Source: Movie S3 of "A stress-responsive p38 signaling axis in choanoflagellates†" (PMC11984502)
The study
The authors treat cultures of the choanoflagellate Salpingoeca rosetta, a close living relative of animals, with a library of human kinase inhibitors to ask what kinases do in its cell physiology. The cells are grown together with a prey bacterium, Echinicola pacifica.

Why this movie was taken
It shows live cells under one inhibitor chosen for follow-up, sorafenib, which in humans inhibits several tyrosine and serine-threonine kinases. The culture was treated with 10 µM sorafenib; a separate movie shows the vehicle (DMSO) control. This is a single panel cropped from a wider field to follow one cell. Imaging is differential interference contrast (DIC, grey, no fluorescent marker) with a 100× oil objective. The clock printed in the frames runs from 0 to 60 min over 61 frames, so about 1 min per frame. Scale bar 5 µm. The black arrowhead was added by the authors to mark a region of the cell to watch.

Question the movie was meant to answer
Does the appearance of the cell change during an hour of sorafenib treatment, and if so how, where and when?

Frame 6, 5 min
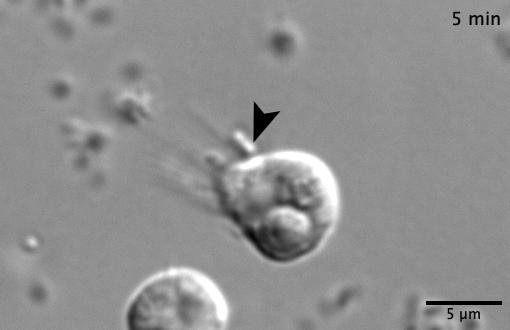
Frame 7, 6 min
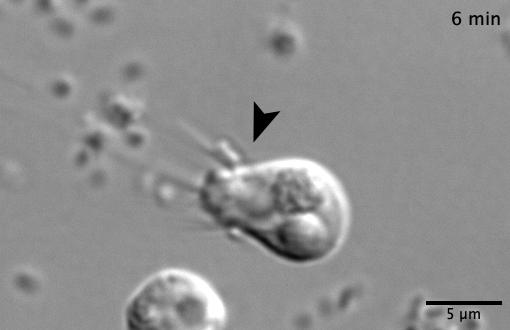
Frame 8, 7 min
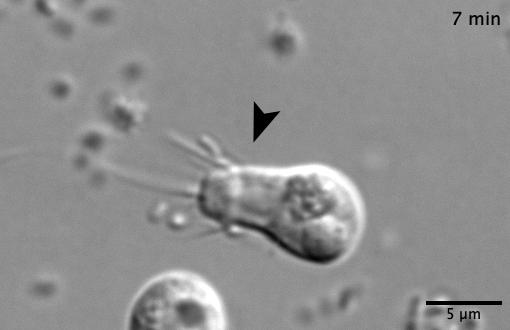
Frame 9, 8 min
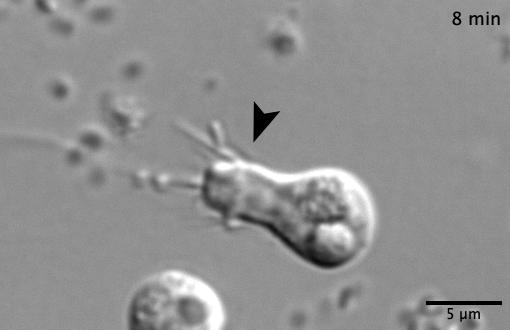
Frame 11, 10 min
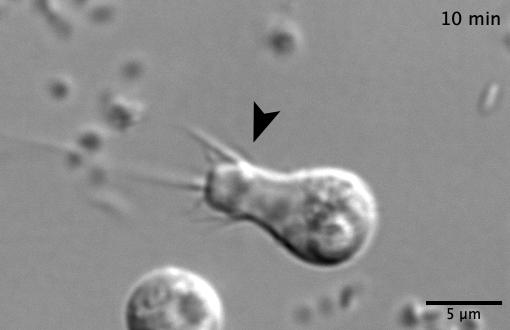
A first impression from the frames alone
The cell jumps from round to a long-necked flask within about 3 min, holds it, then relaxes while the drug is still present. Seen: the body is nearly round until 4 min and broadens toward the collar at 5 min. It then lengthens from about 8 to 11.7 µm by 8 min, apex first and basal pole second. A waist of about 4 µm holds to 13-14 min, then fills until the cell is a compact pear of about 9.7 µm by 20-28 min. Collar, flagellum and cell edge stay intact, so this does not look like lysis or cytokinesis. Earlier notes record other treated cells forming flasks and at least two rounding up again, while the few DMSO cells did not. Inference: a pulse of cortical contraction around the neck, or brief loss and recovery of cortical balance, would give a fast start, a plateau and a slow return. Adaptation to the inhibitor is possible, as is a transient from handling or settling. The time of drug addition relative to clock zero is not stated.

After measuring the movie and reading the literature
Drugged choanoflagellates become flasks; three of four shorten
In one sorafenib recording, four choanoflagellate cells pushed out their feeding end into a flask within minutes; three shortened again with no washout shown, and one stayed a flask for as long as it could be followed.

What cannot be said comes first. The files hold no timed drug addition, washout, matched-interval control or cytoskeletal marker. Two attempts to measure the DMSO cells failed; the second also missed the flask it should have found. The control therefore rests on looking at four cells every 5 min. None shows a discrete flask, though one is persistently tapered.

The followed cell itself is clear. A compact body with a collar lengthens from 8.8 µm at 4 min to 12.1 µm at 8 min, holds near 12 µm to 14 min and shortens to 9.7 µm by 24 min. Estimated volume is 224-234 µm³ at 4, 8, 13 and 20 min, with single-frame values from 207 to 243, so there is no evident swelling. The collar already lies in the image plane and the vacuole keeps its place, which argues against rolling. The tip projects about 2 µm past the bases of the outer microvilli. Then the cell lengthens again, to 11.25 µm at 60 min, now without a neck and with fine filaments. Relaxation is not the end state.

In the parent field, seven cells can be followed long enough. Four form clear flasks. Three shorten: the S3 cell, the lower-right cell (9.3 to 7.4 µm) and the left cell (about 10.2 to 8.2 µm). The fourth remains a flask to at least 44 min. The neighbour makes a short knob that shrinks, yet is pointed again at 60 min. The remaining two taper or change outline ambiguously. A corner cell that I first counted is turning over and is excluded; it shows that rolling does happen in this field. Most of the roughly 25 starting cells leave and say nothing about relaxation. S2 and S3 are one recording, so this is not replication.

The paper reports sorafenib-induced elongation and filopodia. Its Fig. 2 has no shape data, and the passages and legends I read do not mention shortening. The nearest independent work is the confinement-induced amoeboid switch of the same species, also reversible, but with flagellum retraction and blebbing. What remains new is a time course: flask, shortening in three of four, and in one cell a second elongation.

The deformation is seen. Sorafenib as cause is likely but weakly controlled, and cortical contraction or adaptation is untested. The finding adds detail to a reported phenotype and deserves modest interest.

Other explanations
1. Rolling from end-on to side view: about 0.04 for the S3 cell, where the collar already lies in plane, the vacuole keeps its place and estimated volume is steady. It does occur elsewhere: a corner cell alternates between long and round outlines between 10 and 15 min while turning, so I removed that cell from the count.
2. Handling, settling, light or evaporation, not sorafenib: about 0.3. Drug-addition time is not given and some cells are pear-shaped at 0 min. Against: staggered onset; no discrete DMSO flask by eye. A 5-min interval would still catch the S3 flask (present at 10 and 15 min is narrower) but could miss a short one.
3. Confinement-induced amoeboid switch: about 0.05; it retracts the flagellum and blebs, while here the flagellum stays and there is one smooth neck.
4. Swimmer-to-thecate settlement: about 0.1 for the flask, more plausible for the late filament-bearing phase; known filopodia are basal.
5. Cytokinesis or lysis: below 0.02; no daughters, edge intact.

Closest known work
Nearest opened: PMC11984502 (source, by keyword) already reports elongation and filopodia under sorafenib in these very movies. Left as new: only the time course (flask, plateau, shortening in 3 of 4 flasks, later second elongation in one cell).
Nearest independent, opened by keyword: PMC7895527. S. rosetta under confinement becomes amoeboid reversibly; escaping cells elongate then round up. Same: reversible single-cell deformation. Differs: confinement, flagellum retraction, blebs.
PMC10770216 (review, opened by keyword): collar contraction and filopodial walking as known effectors; no inhibitor-driven flask in passages returned.
Abstracts in search only: PMC12004702, PMC7616088 (Choanoeca flexa), PMC4012994 (prey capture).

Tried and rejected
Two attempts to measure the DMSO cells failed. Thresholding merged cells and bacteria. A polar edge tracer also failed its positive control: it missed the visible S3 flask and lost the left cell, so its DMSO values (including near-round ones) are discarded. The first S3 mask included filopodia, bacteria and a particle. Left-cell lengths from a check are replaced by a check, whose frames before 8 min and at 45 and 50 min still include bacteria. A check used 45 px per 5 µm where the bar measured 43, so lengths are about 5% low. My first draft counted the corner cell and a pair cell as repeats; the corner cell turns and is removed. Literature searches found no inhibitor-induced transient flask in choanoflagellates, within open titles and abstracts only.

